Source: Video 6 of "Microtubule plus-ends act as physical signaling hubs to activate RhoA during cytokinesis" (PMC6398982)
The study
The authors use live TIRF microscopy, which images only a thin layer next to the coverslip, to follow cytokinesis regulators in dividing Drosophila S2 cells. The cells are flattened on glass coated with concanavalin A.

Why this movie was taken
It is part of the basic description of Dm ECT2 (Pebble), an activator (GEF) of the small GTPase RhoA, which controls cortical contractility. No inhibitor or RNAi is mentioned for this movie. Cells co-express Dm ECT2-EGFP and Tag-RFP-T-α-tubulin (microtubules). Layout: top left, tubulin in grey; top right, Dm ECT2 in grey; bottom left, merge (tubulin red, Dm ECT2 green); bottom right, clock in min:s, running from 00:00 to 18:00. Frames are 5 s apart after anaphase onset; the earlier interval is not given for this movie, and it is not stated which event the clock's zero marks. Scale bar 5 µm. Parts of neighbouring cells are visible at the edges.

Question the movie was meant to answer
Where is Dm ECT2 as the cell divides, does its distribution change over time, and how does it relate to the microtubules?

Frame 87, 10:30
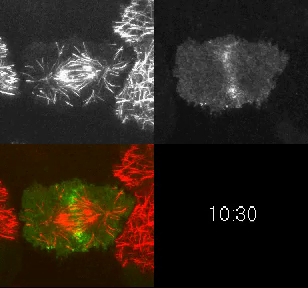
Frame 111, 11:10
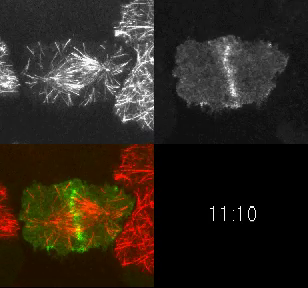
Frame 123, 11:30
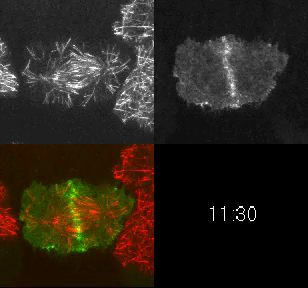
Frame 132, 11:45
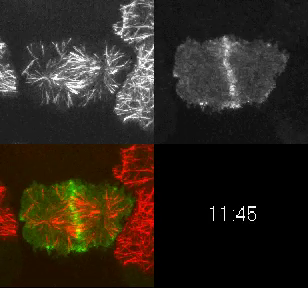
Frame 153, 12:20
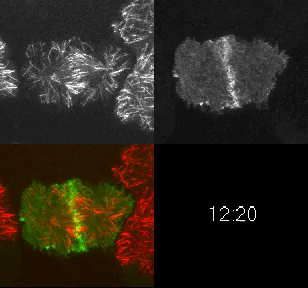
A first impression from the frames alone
Off-equator Dm ECT2 satellites appear at microtubule ends, outlast contact in one case, and never spread. Frames: small spots appear where microtubule ends meet the margin (from about 10:20 and 10:45). One persists after its microtubule withdraws, then fades from about 12:05; another stays at nearly the same place for minutes without growing or merging with the nearby band, and is gone by about 16:40. Inference: a tip can seed a local membrane-held signalling site with a short memory, but feedback there is too weak, or inhibition too strong, for it to grow into a second zone. The delay and the memory are the useful parts.

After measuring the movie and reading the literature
Microtubule contacts mark small ECT2 edge spots
In one dividing fly cell, about five small spots of the Rho activator ECT2 formed where microtubules touched the cell edge and did not spread, as the authors already reported, and only one spot visibly stayed for some seconds after its own microtubule had left.

What cannot be tested comes first. This movie has no membrane marker, RhoA sensor or centralspindlin label, and TIRF does not show microtubules higher in the cell. So neither weak feedback nor inhibition can be tested, and a memory in ECT2 can only be hinted at.

What is seen is that ECT2 spots do form on the cell edge away from the dividing plane: five distinct stretches in this one cell, three traced. None exists before anaphase. Bright sites were 10 of 20 with frequent microtubule contact, 1 of 16 with middling contact and 0 of 19 with little. In the three traced spots ECT2 rose 10-30 s after contact began. Contact is therefore linked to spots but not sufficient. Video 19, the only other ECT2 movie opened, agrees in part: 3 of 12, 0 of 14 and 1 of 27. Its rank correlation was weak, while its time-resolved association was positive at zero lag, so the 30-90 s lag found here is not general.

The spots do not spread. The long-lived one moves less than 0.1 µm, covers at most about 0.5 µm² and never joins the band. It is not clearly a case of persistence, because microtubules keep reaching it until about 14:34, with gaps only under stricter thresholds. It fades but is not gone: some signal remains after 17:00.

One spot, at the upper right, does outlast its own tip. The tip is absent at 11:24-11:34 while the spot remains, and half its signal is left at 12:14. A more lenient threshold extends contact past that time. Of five contact losses at bright sites, all kept at least 77% of their ECT2 some 20 s later, but in two a microtubule had returned before the half-time, and the events come from few sites. In Video 19, with Polo inhibited, the half-time was 15-20 s in 3 of 3. Fig 4C shows microtubule brushes reaching the edge from above the imaged layer, which could feed a spot unseen.

The paper already reports the main point: ECT2 appears 10.5 s after contact and peaks at 1.5 min (Fig 2A-C), and the caption of this movie points to the same minutes. It states that polar RhoA and myosin signals are lost with their tips, and draws an unknown feedback in its model. What I did not find there is how long ECT2 stays after a single tip leaves. That is a modest open measurement, supported here by one clean spot, and slow unbinding alone would explain it.

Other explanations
(a) Short local memory of ECT2 after the tip leaves. For: TR at 11:24-11:34; in 5 contact-loss events at bright sites (several from the same spots) ECT2 was still >=77% of its prior level about 20 s later in 5 of 5, with half-times 10-70 s. Against: in 2 of 5 a microtubule was back before the half-time (3 of 7 at the stricter threshold, where one event had already halved at 0 s); lenient threshold removes the TR delay; Fig 4C shows brushes reaching the edge from above the TIRF layer. About 30%.
(b) Feedback too weak, or inhibition too strong, to spread. Seen: no spread. The cause is untested; a tip-sized source would look the same. About 20%.
(c) Folds or filopodia. For: spots lie on small projections and no membrane marker exists. Against: other ragged edge stays dark and no spots exist before anaphase. About 10% as whole cause; partial boost open.
(d) Noise or bleed-through. Against: many SD above baseline, and TR has no tubulin at the spot for several frames. <3%.

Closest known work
PMC6398982 (source; opened, passages plus figures): nearest. Same spots, delay and amplification; polar signalling lost on tip disassembly. Left over: how long ECT2 stays after one contact ends, seen clearly in 1 spot only.
PMC9206115 (opened by keyword): Rho/Ect2/RGA-3/4 excitability with positive feedback and F-actin-linked inhibition in frog and starfish; waves, not static tip-linked spots.
PMC5177604 (opened by keyword, nothing relevant returned; abstract read): local ECT2 membrane targeting causes unilateral furrowing in human cells; no microtubule-tip spots in the abstract.
PMC7401816, PMC4905281, PMC8490981, PMC4029619: search abstracts only, not opened.

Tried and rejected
A fixed 35-55 s memory: dropped, contact end moves by a minute or more with threshold. The 30-90 s lag as a general delay: dropped, p about 0.02 uncorrected over 15 lags here, lag 0 at p 0.06, and best at lag 0 in Video 19. 'Gone by 16:40': dropped, residual signal. Spearman 0.56 in this movie did not repeat in Video 19 (0.17, p 0.24). The Left spot as a clean case: its tubulin baseline is contaminated by the neighbour cell. Weak feedback or strong inhibition: needs RhoA sensor, centralspindlin marker, membrane marker and FRAP, none available.

